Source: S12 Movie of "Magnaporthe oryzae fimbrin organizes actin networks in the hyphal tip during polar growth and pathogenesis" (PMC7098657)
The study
The authors film live hyphae of the rice blast fungus Magnaporthe oryzae by confocal microscopy (Zeiss LSM880 with Airyscan detector) and test what the actin cross-linking protein fimbrin (MoFim1) does, by comparing wild type (WT) with a MoFim1 knockout mutant (Mofim1).

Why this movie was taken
It is part of a set following GFP-tagged proteins of the secretion machinery in both strains. Four panels are stacked, one hypha in each. From top: Exo84-GFP in WT, Exo84-GFP in Mofim1, Sec9-GFP in WT, Sec9-GFP in Mofim1. Green is the GFP fusion, expressed from the gene's own promoter. Exo84 is a component of the exocyst, a complex that tethers secretory vesicles to the plasma membrane; Sec9 is a membrane-bound t-SNARE. The clock (min:s), printed only in the top panel, runs from 0 to 06:38.975 over 21 frames, about 20 s apart; that it applies to all panels is assumed. Scale bar 5 µm, drawn in the bottom panel.

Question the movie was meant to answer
Where in the hypha is each protein found over time, and does this differ between WT and the mutant?

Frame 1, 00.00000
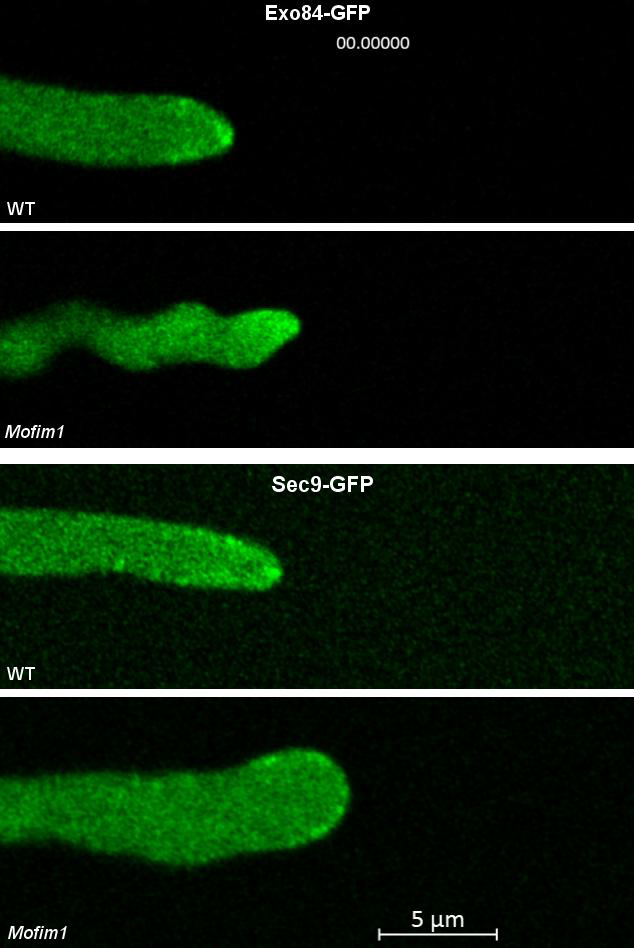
A fungal hypha lengthens almost entirely at its apex, where secretory vesicles deliver membrane and wall-building enzymes. In filamentous fungi generally, vesicles travel to the tip on microtubules and actin cables, gather in the Spitzenkörper, are tethered to the plasma membrane by the exocyst (including Exo84) and fuse through SNAREs such as Sec9. Fimbrin bundles actin filaments. In this fungus it has been reported in cytoplasmic patches, in the subapical collar associated with endocytosis and in the Spitzenkörper region (PMC10803693), so its loss could disturb delivery, membrane recycling or both. The movie asks whether the tethering and fusion machinery still finds and holds one apical site without MoFim1.

At the start, both wild-type hyphae look polarized: each is smooth and tapering, with Exo84 concentrated in a small spot at the extreme apex and Sec9 also enriched there, plus scattered cortical spots farther back. Both proteins also fill the cytoplasm, so only part of each pool is at the tip. The mutant hyphae differ. The Exo84 hypha is wavy, probably a record of earlier shifts in growth direction, and its signal is raised broadly through the apical region rather than in a sharp spot. The Sec9 hypha has a swollen, rounded end with a faint rim but no apical focus, suggesting dispersed secretion. Growth itself cannot be judged from one frame.

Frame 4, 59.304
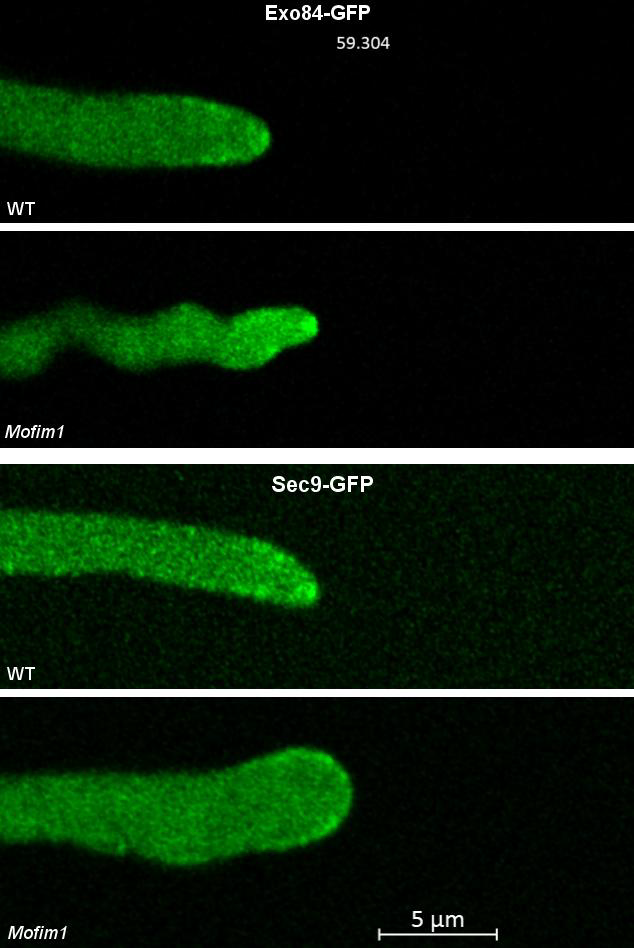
Both wild-type hyphae are elongating steadily, adding about 1.5 µm (Exo84) and 1.8 µm (Sec9) at the apex in a minute (if the scale bar and clock apply to all panels), while their flanks hold their shape. Exo84 and Sec9 advance with the tip instead of staying in the membrane left behind, so the apical pools are probably renewed by vesicle delivery and membrane recycling. The Exo84 spot is not constant: it almost disappears around 40 s, then returns fainter and more cap-like, while the tip keeps advancing at the same pace. A bright focus is therefore not needed at every moment, unless it briefly left the focal plane. The Sec9 hypha bends gently without losing its apical enrichment.

The mutant Exo84 hypha extends about half as far, pushing a narrower outgrowth from its wide apical lobe. Exo84 now concentrates at that new tip, which qualifies the earlier note: without MoFim1 the exocyst can still focus, at least transiently. Alternating broad and narrow growth could produce the wavy outline. The swollen Sec9 mutant barely advances, and its rim stays without a focus, consistent with secretion lacking a single target, although a stalled hypha would look similar.

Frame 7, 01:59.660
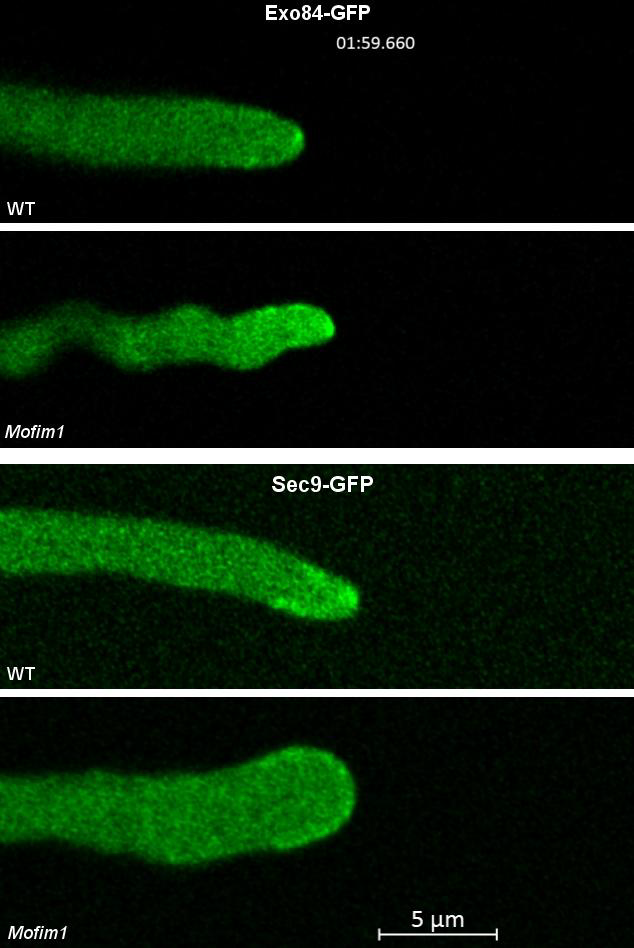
Wild-type tips keep secretion aimed at one small site while growing about 1.4 µm (Exo84 hypha) and 1.7 µm (Sec9 hypha) this minute. Exo84 again forms a compact spot at the extreme apex, so the cap-like look at 59 s was probably a fluctuation. The Sec9 hypha levels out of its bend while Sec9 stays concentrated in the apical region, with its strength at the very tip varying. Sec9 also marks the cortex along one subapical flank, perhaps membrane left behind by the advancing tip.

The mutant Exo84 hypha again grows at about half the wild-type rate, near 0.7 µm. Its narrow outgrowth rounds and widens as Exo84 changes from a focus to a broader crescent. Spreading the tethering sites would widen the area receiving new membrane and wall, supporting the suggested link to the wavy outline. The swollen Sec9 mutant gains only about 0.1 µm, with Sec9 still around its rim, so stalling and dispersed secretion remain hard to separate.

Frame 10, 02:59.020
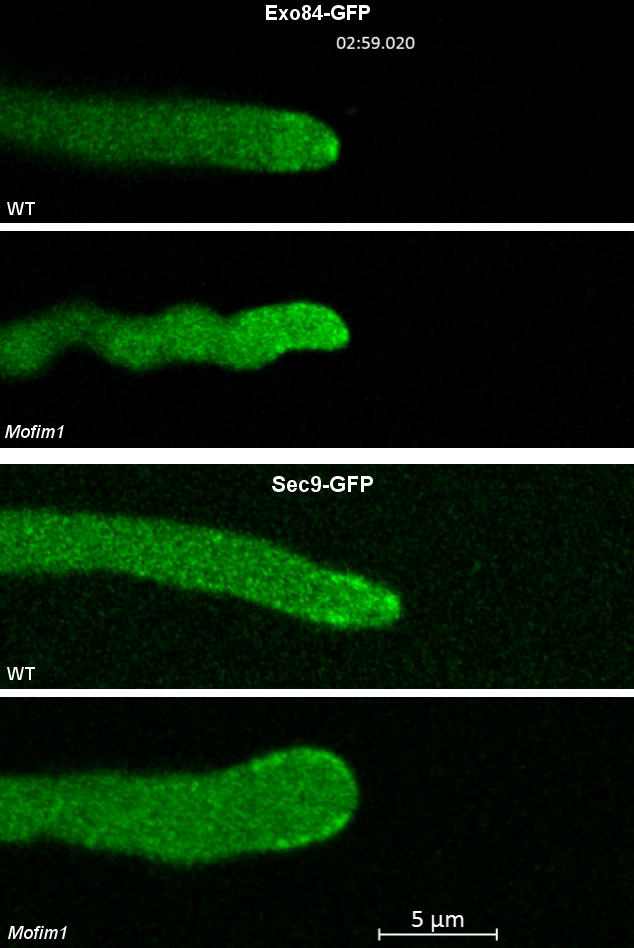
Both wild-type tips keep renewing a single growth site, gaining about 1.5 µm (Exo84) and 1.8 µm (Sec9), with a small Exo84 focus still at the apex. Sec9 now marks both flanks just behind the tip as well as the tip itself. This zone has moved forward with the tip, and the cortex it marked a minute ago has dimmed. That weakens the earlier idea of Sec9 left behind in old membrane; retrieval by endocytosis and redelivery would fit better, though neither is visible here.

The mutant Exo84 hypha gains only about 0.6 µm and changes direction. Exo84 gathers into a compact spot toward one side of the apex, the tip turns that way, and the spot then fades. Such a wandering, unstable tethering site probably builds the wavy hypha, so misplacement matters as much as the spreading noted before. The swollen Sec9 mutant remains nearly stalled, its rim still labelled without a dominant focus.

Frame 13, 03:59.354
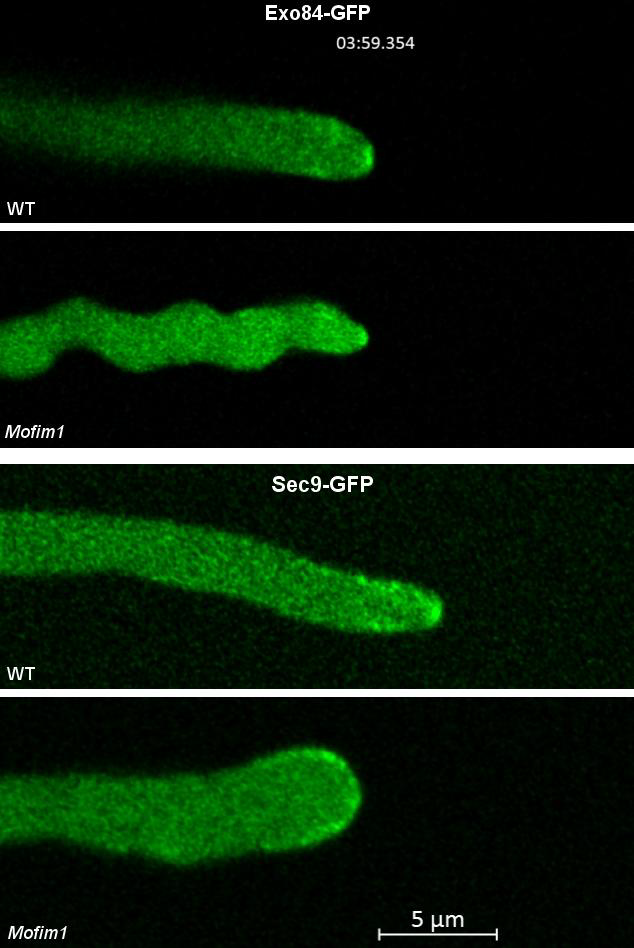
The mutant Exo84 hypha begins another cycle of refocusing: Exo84 is spread in patches over the broad apex early in the minute, then gathers at one side, where a narrower outgrowth emerges from the wide lobe. This repeats the outgrowth seen at 59 s, about 3 minutes and 2 µm of growth earlier. The older bulges alternate sides about every 2.5 µm, so repeated loss and off-axis re-establishment of the tethering site probably built them. The hypha gains about 0.8 µm, so MoFim1 loss seems to destabilize polarity rather than abolish it.

Wild-type tips grow steadily, by about 1.5 µm (Exo84) and 1.8 µm (Sec9). The Exo84 focus dims briefly, then returns brighter at the apex, without any change in growth rate. Sec9 forms a clearer apical crescent, while its flank-labelled zone keeps pace with the tip, again consistent with recycling. The swollen Sec9 mutant gains about 0.2 µm, roughly twice as much as in the minute before. Sec9 lines its dome, strongest in patches on the shoulders, especially one of them, with no single growth site.

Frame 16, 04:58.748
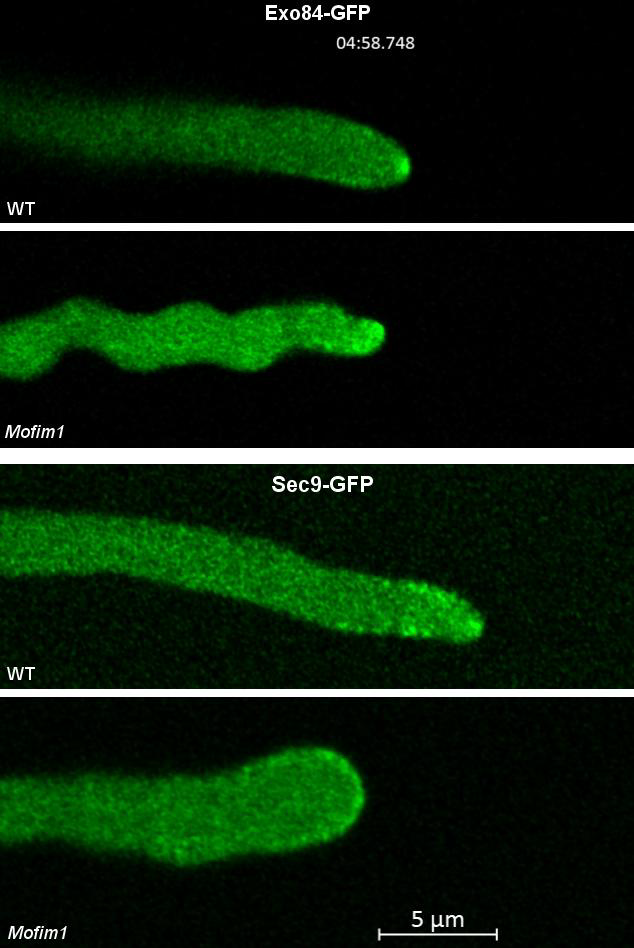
Without MoFim1, the exocyst can find a new growth site but seems unable to keep it compact. The mutant Exo84 hypha gains about 0.7 µm as the narrow outgrowth lengthens with Exo84 at its tip. The outgrowth then begins to round into a blunt knob, and Exo84 brightens across its end rather than in one spot. The same focus-then-spread sequence followed the outgrowth at 59 s, supporting a repeating cycle, probably with tethering sites spreading and widening the wall being built.

In wild type, Exo84 stays in a small apical focus even as the tip curves gently, so the growth direction can shift without the site dispersing (about 1.6 µm gained). The Sec9 hypha also curves and gains about 1.8 µm. Its Sec9 crescent weakens, then partly returns, while the spotted zone on both flanks, about 1.5–4 µm behind the apex, advances with the tip. In Neurospora, endocytic patches form a collar at 1.5–3.5 µm (PMC12387980), but this marker cannot show retrieval.

The swollen Sec9 mutant changes too. Sec9 shifts from the shoulders toward the front of the dome and forms a broad arc there, as the tip gains about 0.2 µm. Membrane fusion machinery may be regathering at one pole, though over a much wider front than in wild type.

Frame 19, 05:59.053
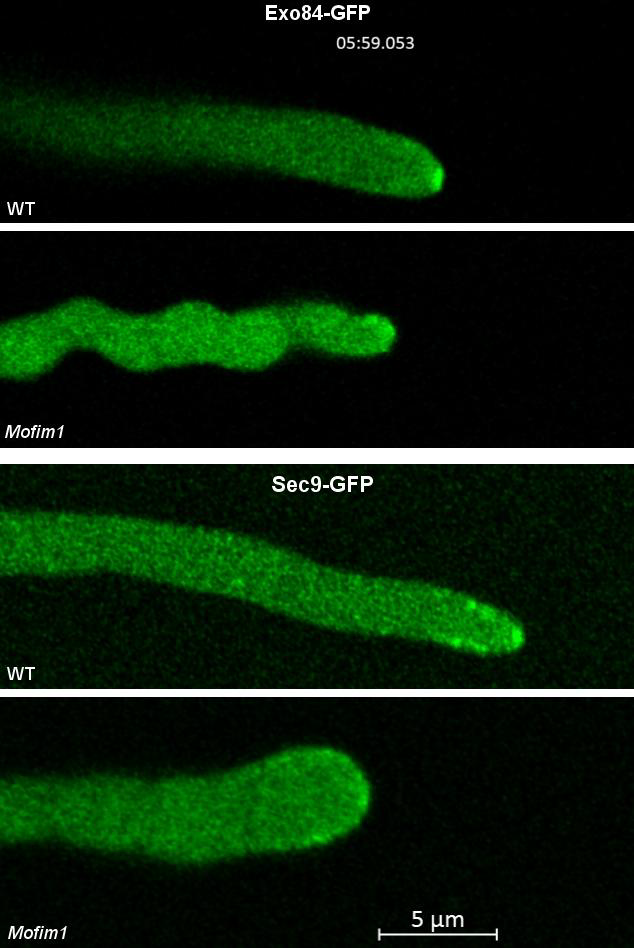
Wild-type hyphae keep delivery aimed at one apical site and grow steadily, by about 1.5 µm (Exo84) and 1.8 µm (Sec9). Exo84 holds its small apical focus throughout. Sec9 builds from a weak crescent into a compact apical spot, while its flank zone again keeps pace behind it. Because growth does not track this brightening, Sec9 abundance at the tip is probably not what limits extension.

The mutant Exo84 hypha slows to about 0.4 µm as the knob widens. Exo84 forms a patchy edge with slightly stronger signal toward one shoulder, and no new dominant focus has formed. This fits the spreading phase of the proposed cycle. The overall dimming of the knob should not be read as loss of Exo84, because the tip is also drifting out of focus and Exo84 stays about as enriched there relative to the cytoplasm behind.

The swollen Sec9 mutant advances about 0.2 µm, so “stalled” was too strong: it grows very slowly, and mostly at its front rather than by swelling all round. Sec9 keeps its broad frontal arc, never a compact spot. Even allowing for its greater width, the hypha adds much less surface than wild type, so spreading secretion over a larger dome cannot alone explain its slow advance; net membrane addition is probably reduced too.

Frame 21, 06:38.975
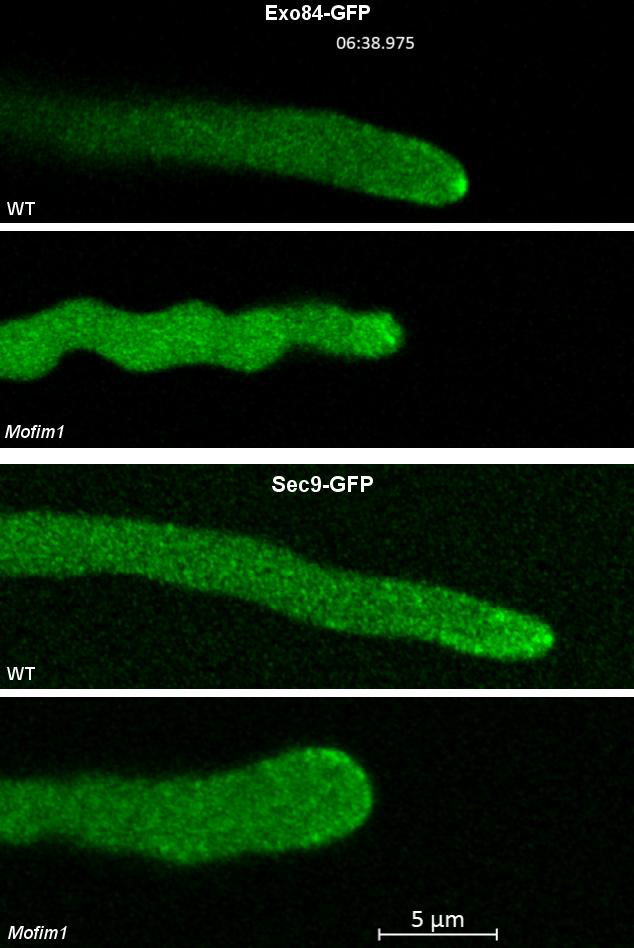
Wild-type hyphae finish the movie still feeding one apical growth site. In these last 40 s they gain about 1.0 µm (Exo84) and 1.3 µm (Sec9), the same pace as before. Exo84 widens briefly into a small cap, then is compact again at the apex. Sec9's apical spot weakens a little, while the labelled flanks advance with the tip, in keeping with continued recycling.

The mutant Exo84 hypha gains only about 0.3 µm. Exo84 appears in patches across the blunt knob and is now strongest near the middle of its end. This may be the start of refocusing, but no narrow outgrowth has emerged, so the second cycle remains incomplete; the tip is also increasingly out of focus, which blurs both its outline and any small spot. The Sec9 mutant creeps about 0.1 µm, its frontal arc of Sec9 now fainter and still not a compact focus.

MoFim1 therefore appears to be needed to keep secretion compact and in place. With one hypha per panel, the two mutant shapes may reflect different hyphal states rather than a difference between Exo84 and Sec9.

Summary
A hypha extends by fusing secretory vesicles at its apex; exocyst proteins such as Exo84 tether them and SNAREs such as Sec9 help them fuse. Wild-type hyphae kept this machinery at one advancing site. From 0 to 06:39, the Exo84 hypha grew about 10 µm and the Sec9 hypha about 12 µm, both steadily, through gentle bends and fluctuations in apical signal. The Exo84 focus almost vanished at 00:40 and was brightest after 03:39. Sec9 also marked flanks about 1.5–4 µm behind the tip, a zone that moved forward with it and probably reflects membrane recycling.

Without MoFim1, the wavy Exo84 hypha grew about 4.4 µm. Exo84 focused on a narrow outgrowth around 00:59, spread as it widened by 02:00, refocused off-axis near 04:00, then spread over a blunt knob from about 05:00, although the tip was drifting out of focus by then. The swollen Sec9 mutant crept about 1.0 µm. Sec9 lay mainly on the dome's shoulders until about 04:00, then formed a broad arc at its front; the advance rose from about 0.12 µm/min in the first 3 minutes to nearly 0.2 µm/min after 04:00. MoFim1, which cross-links actin, probably stabilizes the secretion site. Other work reports no stable actin accumulation in the Spitzenkörper region of this mutant (PMC10803693), but actin, vesicles and endocytosis were not imaged here.

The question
The movie answers this partly. In wild type, Exo84 occupies a small apical spot, occasionally cap-like or nearly absent, plus cytoplasm (01:59, 04:58, 06:38). Sec9 occupies a variable apical spot or crescent, subapical flanks and cytoplasm (03:59, 04:58, 06:38). In the mutant, Exo84 alternates between a focus, often off-axis (03:59), and a broad or patchy distribution (01:59, 06:38). Sec9 lines the swollen dome, first strongest on the shoulders (02:59), later across the front (04:58), never in a compact spot. The strains therefore differ clearly in these hyphae. With one hypha per condition, the movie cannot show how common this is, or whether mislocalization causes the abnormal shape or follows from it.

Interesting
1. The mutant's bulges, which are partly bends, alternate sides about every 2.5 µm, roughly 4 minutes of growth, suggesting an oscillating polarity site. The tip's width 1 µm behind the apex also cycled, from about 1.5 to 1.8 µm, back to 1.4 µm and wide again. Confidence is moderate: only one full focus-spread cycle was filmed, and the last widening is partly blur. Longer movies of Exo84 with a Cdc42 activity reporter and an actin marker could test whether polarity or actin changes first.

2. The swollen Sec9 mutant adds roughly seven times less surface than its wild-type counterpart, estimated from width and extension, yet it grows mainly at its front and somewhat faster once Sec9 gathers there. It may be slowly re-establishing a tip: in the set's actin film, a swollen mutant tip put out a narrow, actin-rich outgrowth that later blunted. Confidence is moderate for the deficit and for the Sec9 shift, low for cause; the hypha may be unhealthy. Longer films, counts of vesicle arrivals and FM4-64 uptake in many hyphae would separate recovery, delivery and retrieval.

3. Wild-type growth stays steady while apical Exo84 and Sec9 fluctuate, with no correlation from frame to frame, so their tip abundance may not limit extension. Confidence is low, given 20-second sampling and focus changes along the Exo84 hypha. Fast volumetric imaging could correlate signal with growth, and graded depletion could test whether either protein is limiting.

